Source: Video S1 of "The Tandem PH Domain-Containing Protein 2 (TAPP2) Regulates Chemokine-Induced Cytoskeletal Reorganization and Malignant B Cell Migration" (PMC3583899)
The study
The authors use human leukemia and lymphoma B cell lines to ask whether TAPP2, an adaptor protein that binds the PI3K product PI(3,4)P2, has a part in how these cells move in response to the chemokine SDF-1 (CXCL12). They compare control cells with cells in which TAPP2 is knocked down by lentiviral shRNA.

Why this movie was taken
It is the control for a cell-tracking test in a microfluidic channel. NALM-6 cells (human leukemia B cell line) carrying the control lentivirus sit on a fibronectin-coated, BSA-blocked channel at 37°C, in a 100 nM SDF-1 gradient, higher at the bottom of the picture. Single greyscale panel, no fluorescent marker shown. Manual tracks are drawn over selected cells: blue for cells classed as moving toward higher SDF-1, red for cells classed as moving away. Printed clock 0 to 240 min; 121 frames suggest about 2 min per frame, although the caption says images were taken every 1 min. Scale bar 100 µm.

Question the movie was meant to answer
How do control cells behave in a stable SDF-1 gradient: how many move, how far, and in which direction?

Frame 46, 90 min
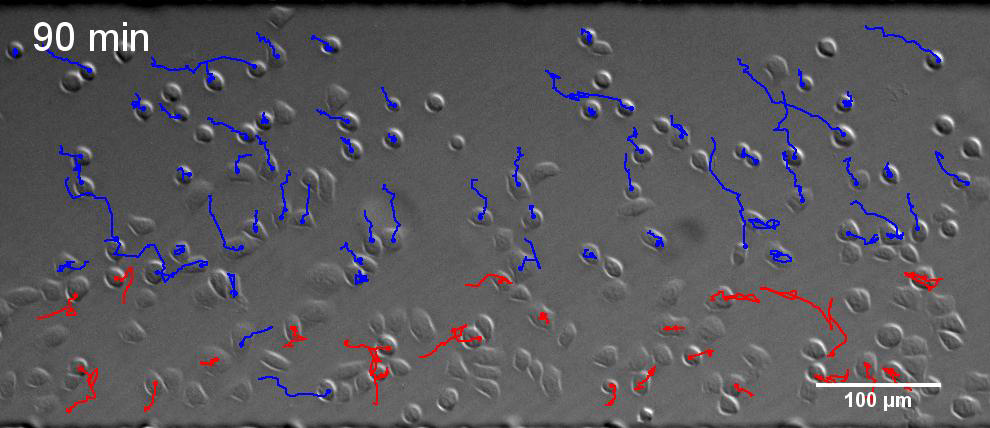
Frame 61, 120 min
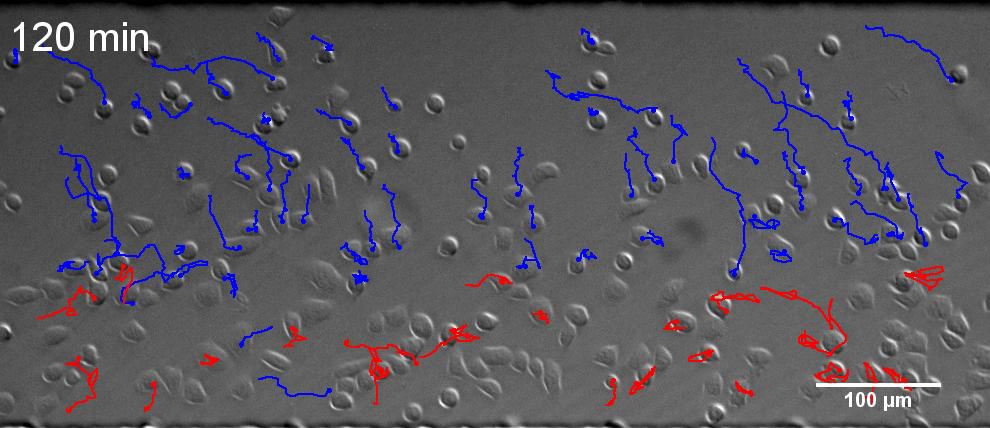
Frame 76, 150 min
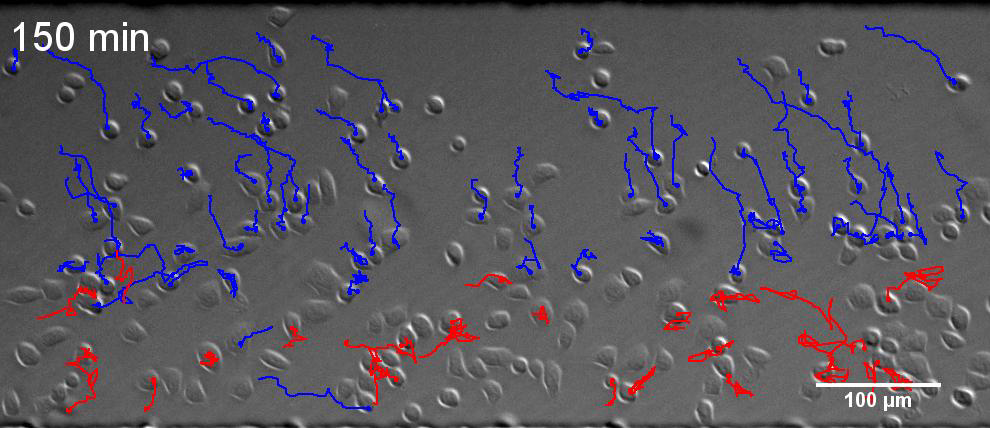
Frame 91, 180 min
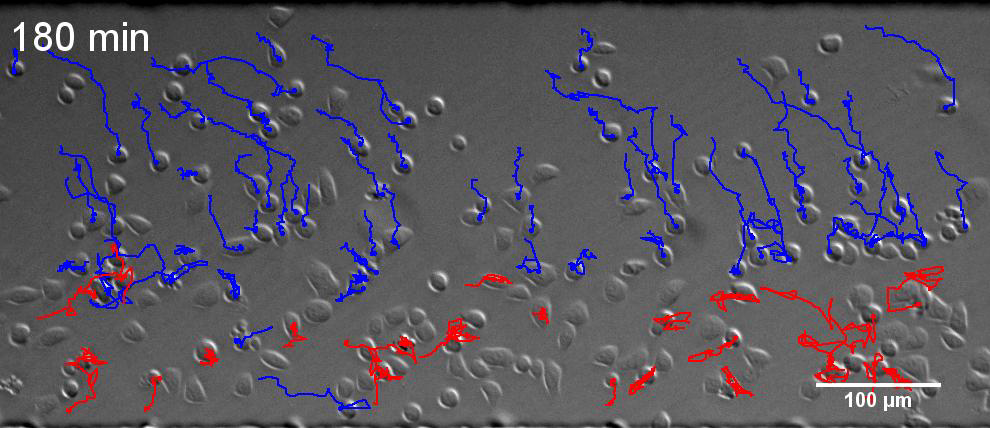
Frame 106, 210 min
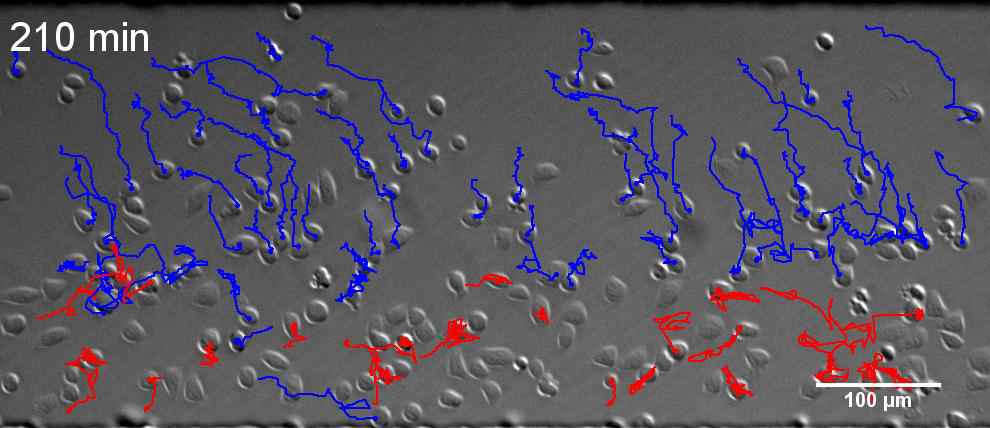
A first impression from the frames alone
Cells seem to converge on a mid-channel depth: runners stop there from below, and some source-side cells retreat toward it from above. Seen: up-gradient tracks from the low half repeatedly end at a similar depth and rarely cross toward the source. On the right a fairly clear strip separates these cells from the source-side population. Late in the test a source-side cell runs diagonally down-gradient and stops next to the parked row. From the notes' track measurements, mean drift is up-gradient below the band, near zero in it and slightly backward beyond about 230 µm. Known: CXCR4 signalling can saturate and desensitise, and directional sensing weakens when receptors are nearly fully occupied. Inference: cells may have a preferred SDF-1 level rather than simply climbing, which would be focusing from both sides. Crowding, integrin adhesion or the class selection could produce the same pattern.

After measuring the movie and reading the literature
Leukemia cells lose direction past mid-channel
In one movie, control leukemia cells drifted up the chemokine gradient in the low-concentration part of the channel and had no average drift beyond about two thirds of its width, but a sharp stopping line and a return from the high-concentration side were not shown.

In this control movie, NALM-6 leukemia cells sit in an SDF-1 gradient rising toward the bottom wall. The first reader saw cells converge on a mid-channel depth: climbers stopping there, others coming back to it. I tracked every detectable cell, ignoring the authors' colours.

The limits come first. A sharp stopping line is not shown: of 29 long climbers, 9 stopped, at 135-238 µm from the low wall, 20 were still moving, and 22 were lost before the end. Return from the source side is not established. Drift at 240-270 µm was slightly backward (35 of 58 tracks), but this vanished with looser linking; of 115 tracks starting at 220-290 µm, 8 moved over 10 µm away and 3 moved toward the source. None crossed 240-280 µm in either direction. The striking diagonal runner is real, but one cell. No second control, other dose or SDF-1 profile is available.

What remains is a loss of direction with depth. Cells at 90-120 µm drift toward the source at 0.195 µm/min; at 210-240 µm, 58 tracks average about zero. This holds in both halves of the recording and under nine tracking settings. It is not only slowing: among steps that move, direction toward the source falls from 0.56 to -0.06. Yet the moving fraction also falls, from 0.43 to 0.22 by 240-300 µm, so motility or adhesion contributes. Cells with free space ahead also lose drift, so crowding is not enough. The authors' red and blue classes are nearly a split by depth, but the pattern remains when classes are ignored, though less clearly in cells away from drawn tracks.

The likeliest cause, untested here, is saturation or desensitisation of CXCR4 at high SDF-1. A receptor-occupancy model fits better than gradient steepness alone, though imperfectly and on an assumed profile. The paper's own added SDF-1, meant to desensitise CXCR4, lowers NALM-6 migration under stroma. An off-centre gradient remains possible. The knockdown cells barely drift at any depth, so they cannot test this; the control-knockdown contrast also holds at matched depths in the low half.

Figure 2A prints the tracks, but the paper then plots them from a common origin and does not discuss depth for this assay. Jurkat cells in 0-100 nM CXCL12 already climbed at low average concentration and lost or slightly reversed direction at 75 nM. This is a new case of a known kind, in one B cell line and one movie.

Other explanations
1. Off-centre or plateaued gradient on the source half. For: no profile is shown in the figures viewed, and a plateau would remove direction. Against: must be asymmetric, since the symmetric steepness-only model fits badly. Untested; about 0.20.

2. Spreading, adhesion or lower motility on the source side. For: flat cells there; moving fraction 0.22 against 0.43. Against: the cells that still move have also lost direction. About 0.12 as main cause.

3. Two-sided focusing on a preferred level. For: -0.036 at 240-270 µm; direction -0.16 among 80 moving steps at 240-300 µm, against 0.01 in 63 KD steps. Against: the drift is not robust to linking; 8 of 115 against 3 of 115 is weak; no crossings back at 240-280 µm; source-side counts do not fall. About 0.06.

4. Crowding. Steps with a neighbour ahead are slower (0.067, n = 42, against 0.135, n = 261, at 120-180 µm), but 141 steps with free space ahead at 210-240 µm average -0.021. Contributes; about 0.07 as main cause.

5. Class selection. Does not create the pattern, which remains in all 346 tracks; off-overlay cells show it less clearly.

6. Time alone. Unlikely: present in minutes 0-120.

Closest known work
Nearest: PMC7231302 (passages opened). Jurkat cells on fibronectin in 0-100 nM CXCL12: at equal slope, cells in the low-average half climb persistently; those at 75 nM average move away with significantly lower index and persistence, read as saturation. Same ligand, top dose and positional effect. What is left as new: the same loss of direction in a leukemia B cell line, with an approximate depth, in one movie.

PMC3064588 (passages opened): T cells in superimposed CCL19/CCL21 gradients climb in the low region, move randomly in the middle and are repelled in the high region, explained by receptor desensitisation. Different receptor; two ligands.

PMC9395945 (passages opened): dendritic cells tracked by low, gradient and plateau zone of a sigmoidal CCL19 profile. Different cell and ligand.

PMC4732661 (search opening only, not opened): T-ALL blasts, chemotaxis or fugetaxis to S1P by dose.

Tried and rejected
Recovery of hand-drawn track ends from the overlay failed; only start positions from a check are used. The KD part of a check stopped with an error because no KD track gained over 25 µm; a check supplies the missing KD counts. After rechecking, two claims were withdrawn: that runners are shown to stop at one depth (only 9 of 29 stopped, 135-238 µm), and that backward drift at 240-270 µm is established (lost with looser linking). Drift at 300-330 µm was set aside as edge-biased, since KD also shows it. Stage drift (under 1 px), class selection, time alone and crowding as sole cause are not favoured.

